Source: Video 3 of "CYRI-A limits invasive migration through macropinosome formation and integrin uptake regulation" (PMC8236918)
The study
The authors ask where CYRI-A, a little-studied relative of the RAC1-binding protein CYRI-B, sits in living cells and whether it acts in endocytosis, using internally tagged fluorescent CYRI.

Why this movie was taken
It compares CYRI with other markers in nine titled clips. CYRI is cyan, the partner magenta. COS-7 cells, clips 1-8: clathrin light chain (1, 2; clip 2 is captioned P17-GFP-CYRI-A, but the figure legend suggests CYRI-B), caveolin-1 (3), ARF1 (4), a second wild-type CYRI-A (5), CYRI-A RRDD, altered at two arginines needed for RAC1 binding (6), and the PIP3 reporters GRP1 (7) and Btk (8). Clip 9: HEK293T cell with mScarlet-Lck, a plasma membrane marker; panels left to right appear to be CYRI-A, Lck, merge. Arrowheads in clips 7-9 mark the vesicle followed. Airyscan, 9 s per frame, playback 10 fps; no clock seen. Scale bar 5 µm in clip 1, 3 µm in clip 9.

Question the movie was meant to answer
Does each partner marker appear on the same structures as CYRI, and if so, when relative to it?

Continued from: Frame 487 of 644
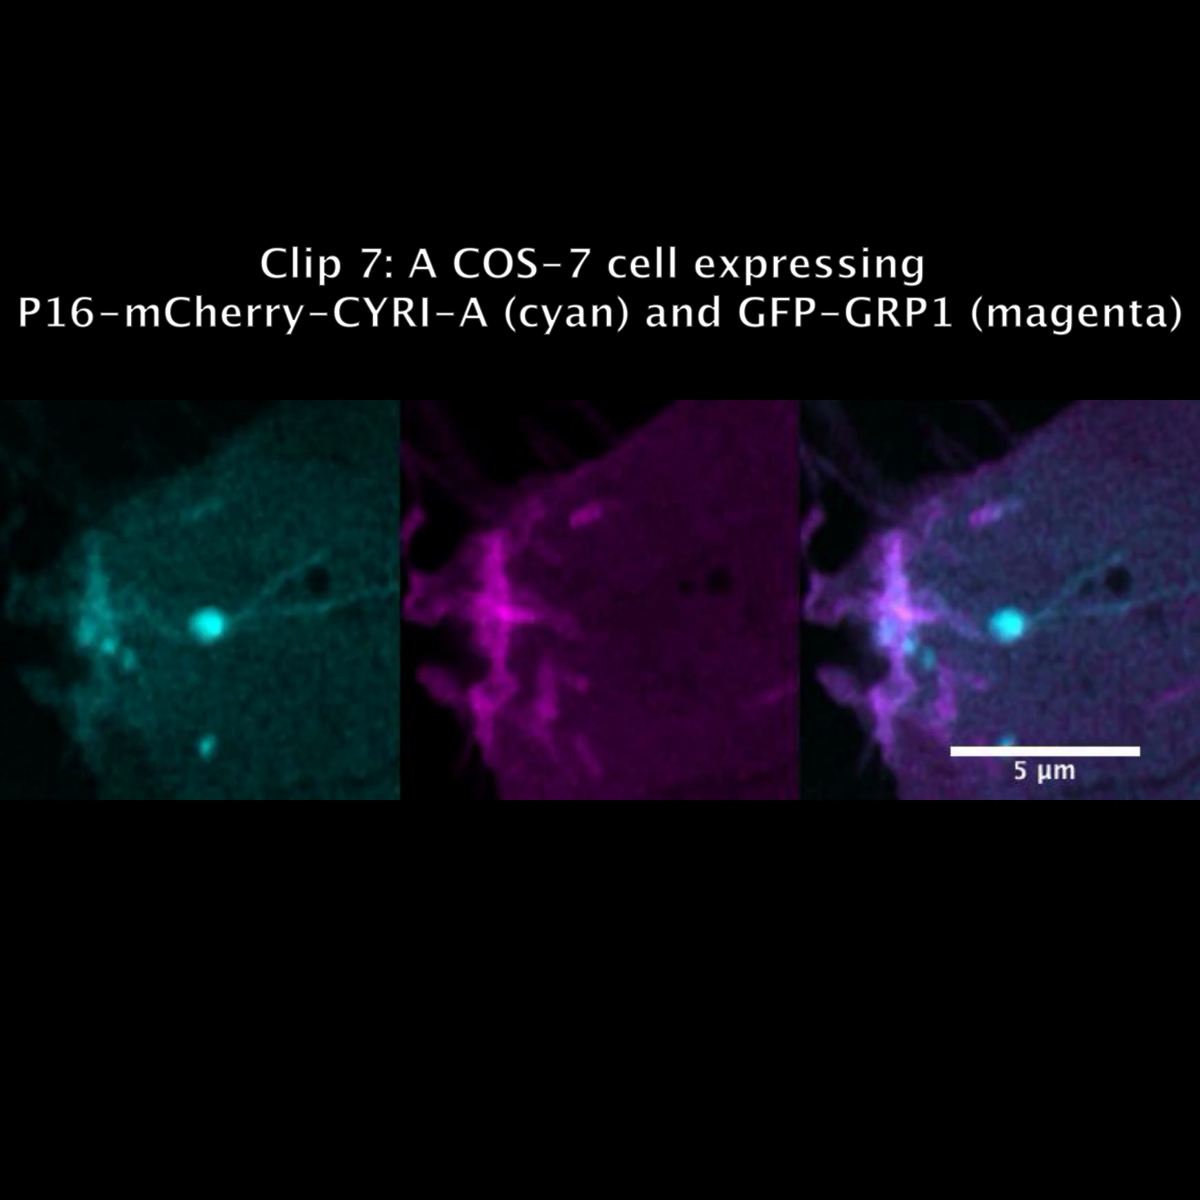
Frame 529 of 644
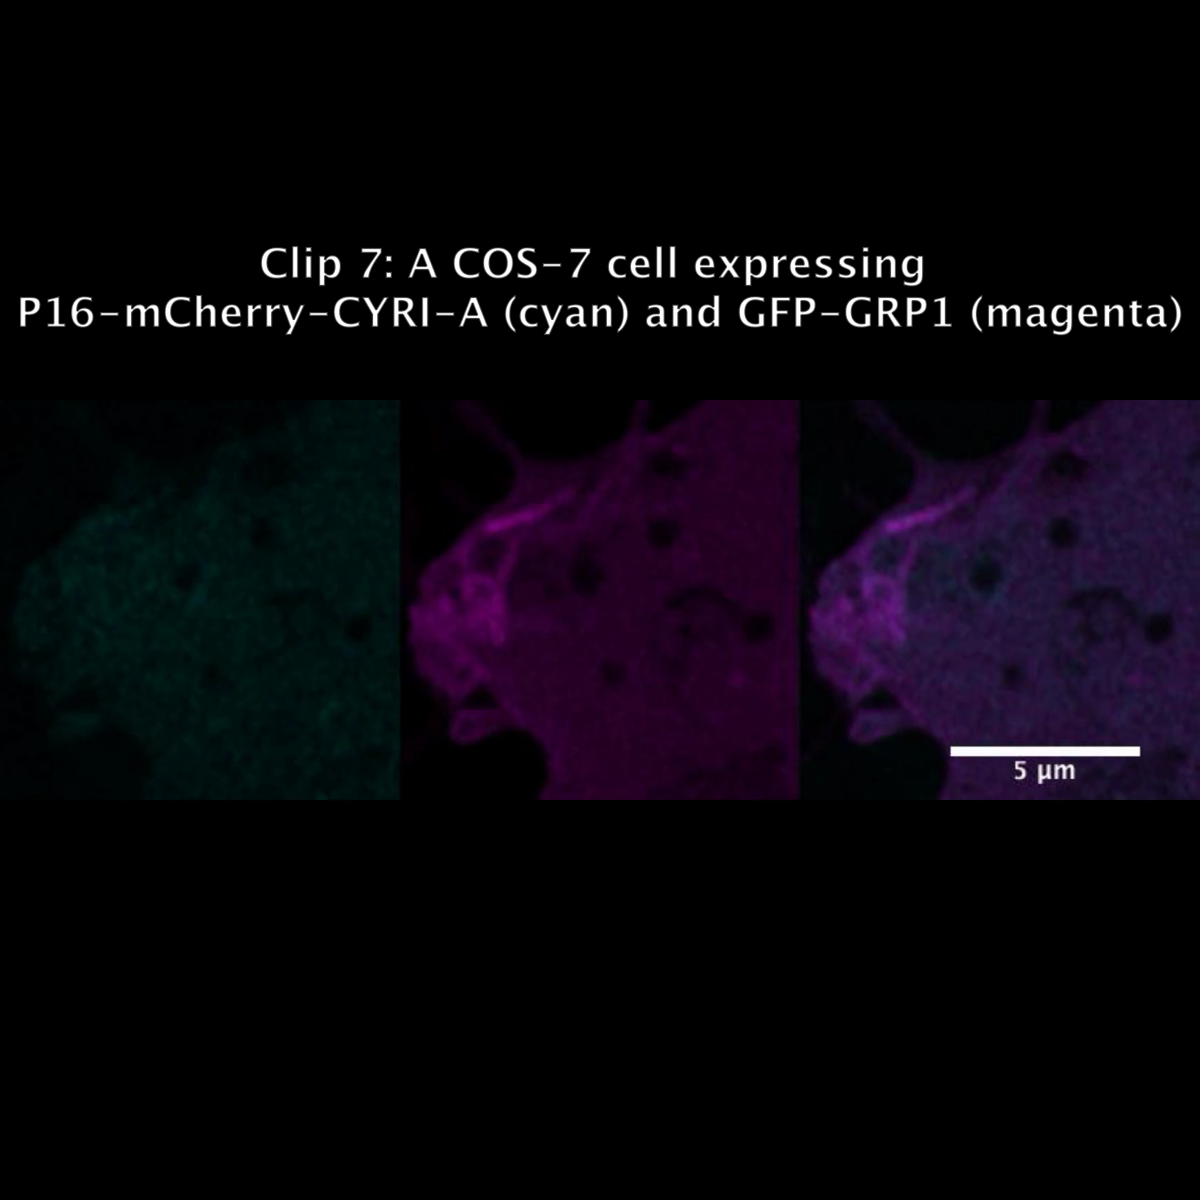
Membranes behind the ruffling margin carry PIP3 first and CYRI-A next. The margin itself stays rich in GRP1, condensing into a dense patch within a minute and later opening into strands and folds. A short body beneath the margin carries GRP1 at 18 s with little CYRI-A. By 36 s a body farther along its path is strong in CYRI-A with much weaker GRP1, and a small curled cluster changes in the same direction over that interval. At about 2.7 minutes the arrowheaded tubule carries both markers; 18 s later GRP1 has gone from it and CYRI-A is brighter, then fades. Near 4.5 minutes a long curved GRP1 strand is joined by CYRI-A along the same line, and GRP1 then weakens. This order would fit CYRI-A arriving as PIP3 is broken down, with PIP3 or a signal made alongside it, perhaps active RAC1, preparing the membrane.

CYRI-A stays only briefly: bodies and tubules are bright for a minute or less and none remains by the end. The mCherry pool fades steadily from bleaching, but that cannot explain such abrupt losses. Several deeper voids carry neither marker and may be stripped macropinosomes. Identity between views rests on position and shape, so a few switches could be neighbours replacing each other.

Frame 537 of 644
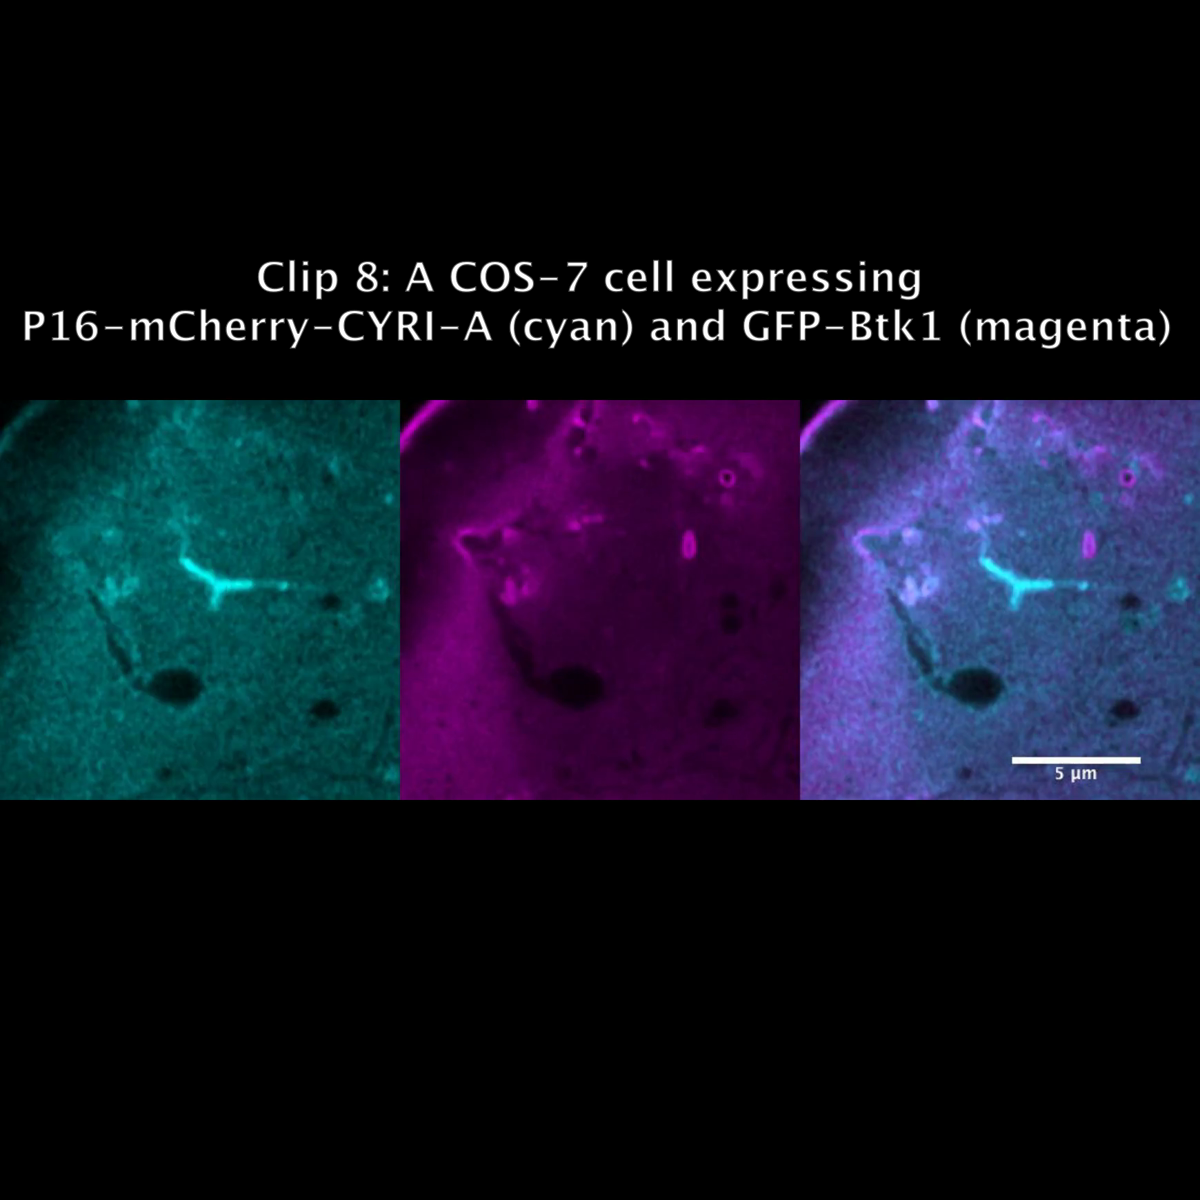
In this eighth COS-7 cell, uptake-type membranes sit in three states side by side: PIP3 alone, PIP3 with CYRI-A, and CYRI-A alone. Btk, reporting PIP3, lines an arc of the cell edge, a bent membrane fold, a ring about 0.65 µm wide and an elongated vesicle about 1.1 µm long. The last two, probably small macropinosomes, show no clear CYRI-A rim. Small clusters behind the fold carry both markers, a clearer overlap than GRP1 showed in clip 7. A branched tubule about 4 µm long is strong in CYRI-A but not enriched in Btk, and one end reaches toward a double-positive patch, so it may be drawn from such a compartment.

These states would fit PIP3 first, overlap, then CYRI-A alone, but a single view cannot order them. A void about 2 µm wide with a long tail has little of either marker and may be an older vacuole or a surface infolding.

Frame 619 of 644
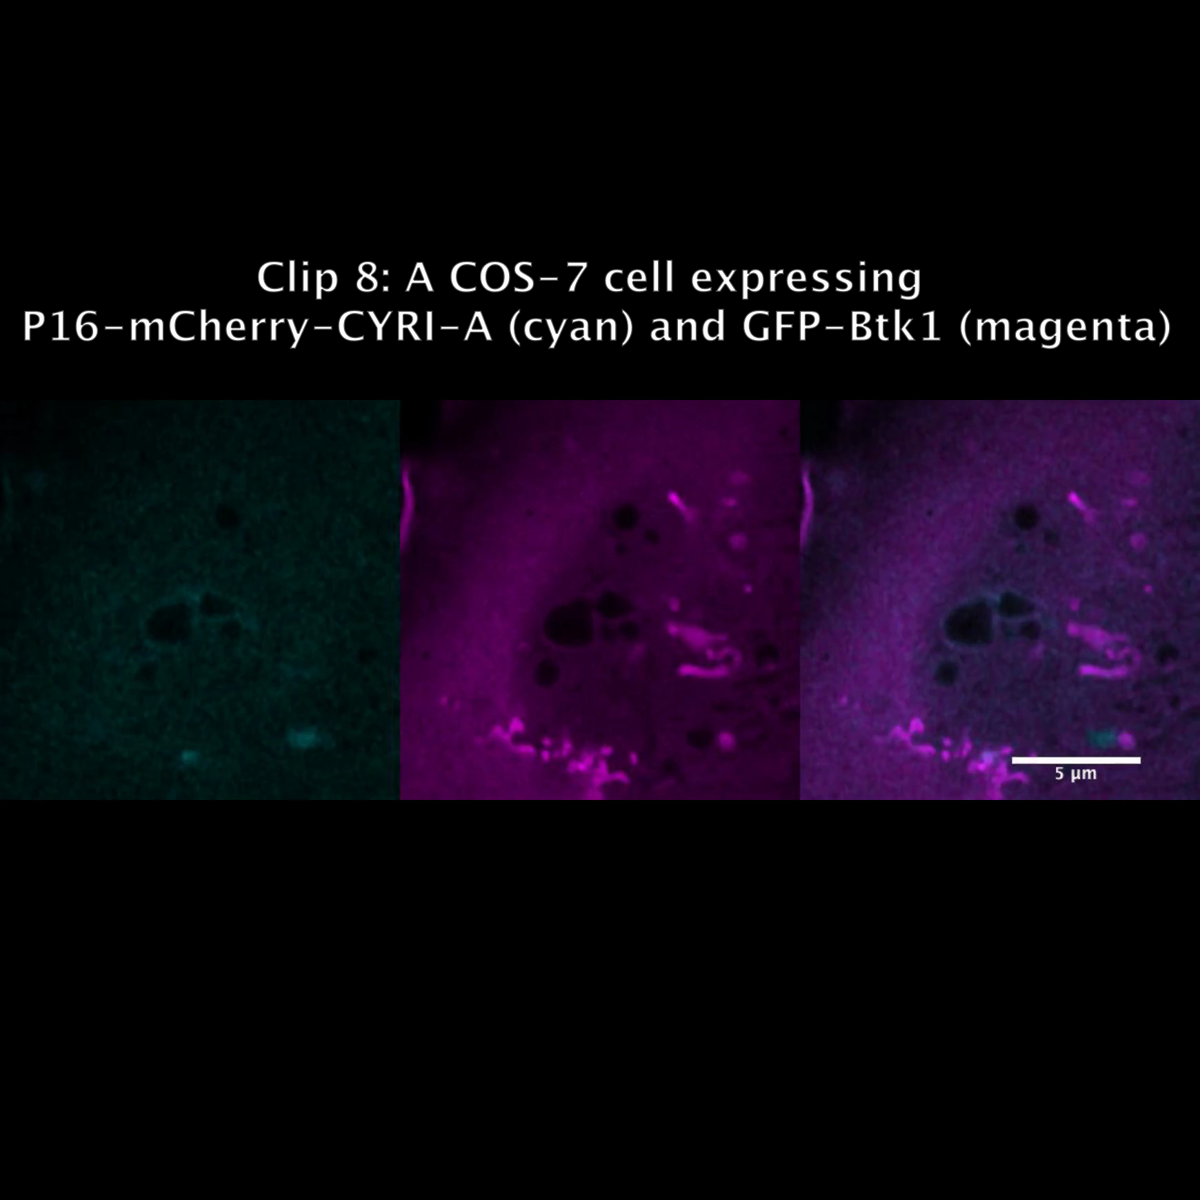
One large vesicle, probably a macropinosome, pulses repeatedly with PIP3, and CYRI-A follows each pulse. Its void carries neither marker for about 1.5 minutes, so it had yet to be coated and was not an older vacuole. Its tail meanwhile breaks into smaller compartments. Btk appears first, and within the next 18–36 s a strong CYRI-A coat builds on the vesicle and its attached rings. Four more Btk pulses follow, 1.8 to 3 minutes apart, and each CYRI-A peak comes about 20–55 s after its Btk peak. CYRI-A stays on the membrane through the first three pulses, is almost gone by about 8 minutes, and then rises and falls twice more. At about 8.5 minutes, for example, Btk alone outlines the vesicle and its folds; within a minute CYRI-A has replaced it.

The same void stays in view and a nearby vacuole shows no pulses, so focus or illumination does not cause them. A delayed negative feedback would fit: PIP3 and RAC1 signalling may recruit CYRI-A, which then damps RAC1, though RAC1 and actin are unlabelled here. CYRI-B competes with Scar/WAVE for RAC1 in vitro [PMC7955166]. A connected tubule and small rings change along with the vesicle, and by now both markers have faded from it.

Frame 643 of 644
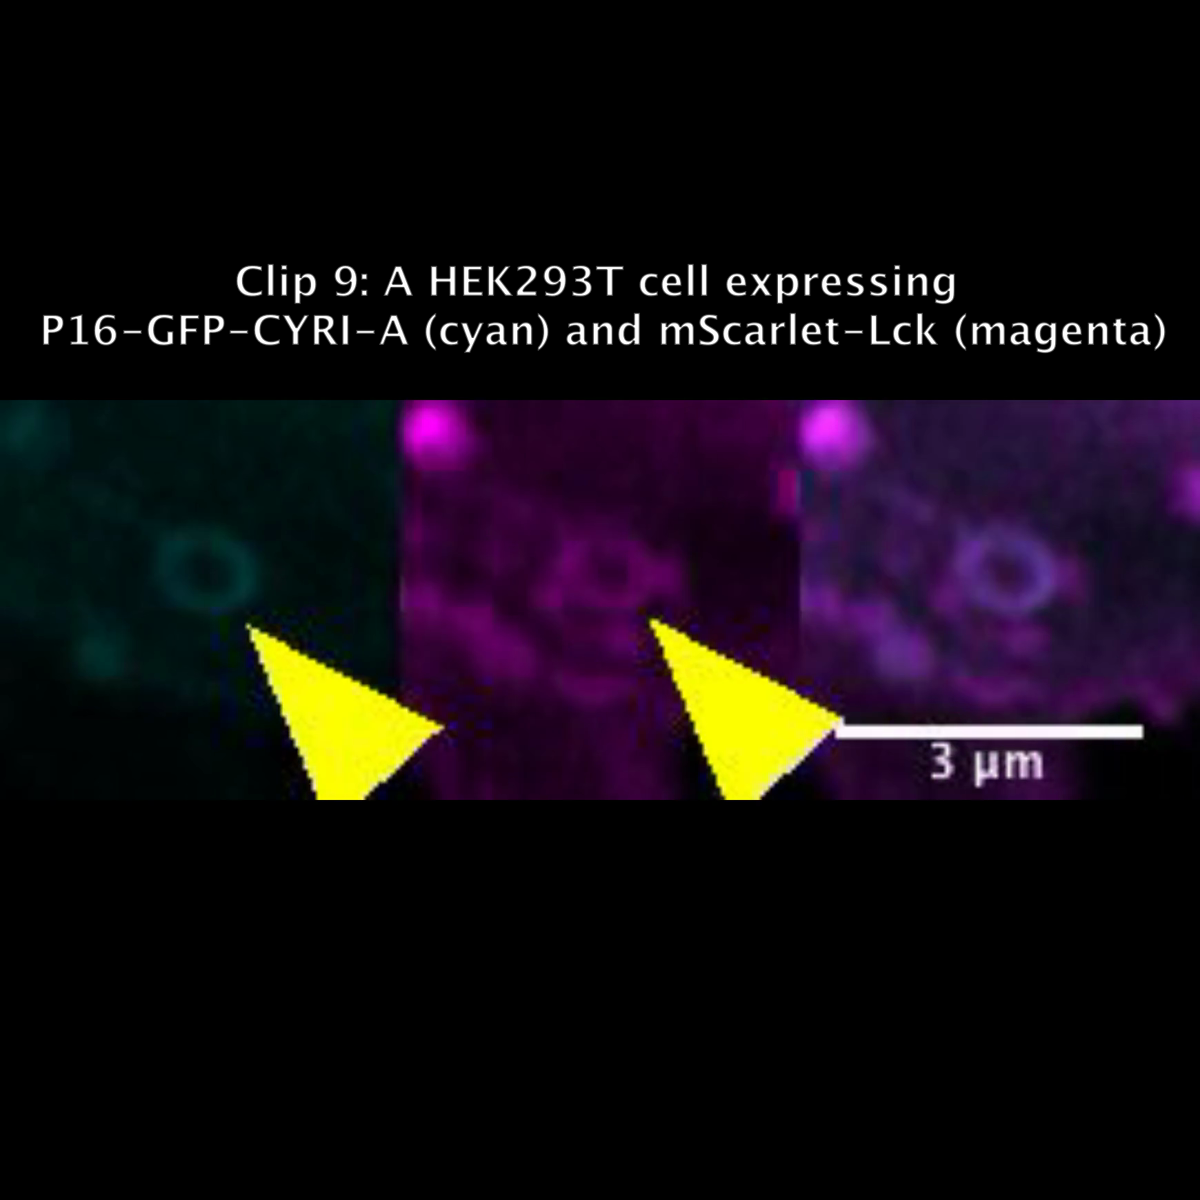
In the final HEK293T clip, a plasma-membrane-derived vesicle becomes visible before CYRI-A reaches it. Lck first marks the edge and folds of an extension while CYRI-A is diffuse. As the folds pile up, an elongated vesicle about 1.3 by 0.7 µm appears with a complete Lck rim and almost no CYRI-A. Within 18 s CYRI-A rises more than three-fold on the same outline, stays high for another 18 s, and has fallen by half 18 s after that, as the vesicle rounds up to about 1 µm. Lck stays nearly constant through the rise and fall, so loss of focus or of membrane does not explain the change. CYRI-A therefore joins after the outline has closed in this plane and begins to leave within about a minute, although sealing itself is not seen. Other Lck-rich membrane lacks strong CYRI-A, so recruitment probably needs a local signal such as active RAC1.

At the end of clip 8, the large vesicle begins another round: over about 36 s Btk returns to its rim and CYRI-A rises with it, while a neighbouring void gains both and a smaller one mainly CYRI-A. PIP3 is probably being made again on the same internal membrane.

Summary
These cells internalise large, probably macropinocytic, vesicles and recruit CYRI-A from the cytosol onto them, mostly after the vesicle outline has closed and usually for only minutes. In clip 1 a fold encloses a void in the first minute; CYRI-A coats it by 72 s and is lost by about 160–180 s while the void persists. Clip 4 shows the same cycle within 144 s. In clip 6 a concave edge becomes an enclosed void by 54 s, is strongly coated by 72 s and is stripped by about 200 s, while RRDD never joins, so recruitment probably needs RAC1 binding. In clip 9 a complete Lck-marked vesicle gains CYRI-A within 18 s, and its coat has halved 36 s later. In clips 7 and 8 PIP3 comes before CYRI-A, and one vesicle repeats this sequence several times. CYRI-A may restrain RAC1–Scar/WAVE signalling on new vesicles, but actin and active RAC1 were not labelled. Residence varies: the clip 3 vesicle keeps its coat for at least ten minutes. CYRI also lines tubules, which extend from a sac, withdraw or appear to break up.

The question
The movie largely answers this. The second wild-type CYRI-A overlaps with no delay at 18 s sampling (341–439). Lck marks the vesicle before CYRI-A and stays as CYRI-A comes and goes (final clip, to 643). PIP3 precedes CYRI-A: GRP1-marked bodies and tubules gain CYRI-A as GRP1 fades (487–529), and on one tracked vesicle each of five CYRI-A peaks follows a Btk peak by about 20–55 s (537–619). Clathrin (1–205) and ARF1 (317–333) form no matching rim at any stage seen. Caveolin-1 forms none either (211–309), though one spot travels with the vesicle. RRDD stays cytosolic at peak wild-type loading (445–479). One optical plane cannot prove when vesicles seal.

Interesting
1. A vesicle pulses with PIP3 every 1.8–3 minutes, and CYRI-A follows each time (clip 8), while a nearby vacuole stays flat. This would fit a delayed feedback in which PIP3 and RAC1 signalling recruit CYRI-A, which then damps RAC1. I am confident of the order and repetition, not of the cause or of how common they are. Add an active-RAC1 sensor and a fluid dye, then inhibit PI3-kinase after sealing or remove CYRI, and ask whether the pulses change. Other phagosomes show repeated waves of a different lipid, PI(3)P [PMC3260314].

2. CYRI-A stays over ten minutes on the clip 3 vesicle but about two in clips 1, 4 and 6. Repeated loading, as in clip 8, could prolong residence; continued RAC1 activity could too. I am confident of the difference, not the cause. Image PIP3 and active RAC1 with CYRI-A on long-lived vesicles, and switch RAC1 on or off optogenetically.

3. CYRI-lined tubules spread from a shrinking sac and some then break into short pieces (clip 2, probably CYRI-B), while another withdraws along the margin (clip 3). They may retrieve membrane, or be surface infoldings. Confidence in their function is low. Label receptor cargo, sorting nexins and surface membrane, and test dynamin or microtubule inhibition with volumetric imaging.

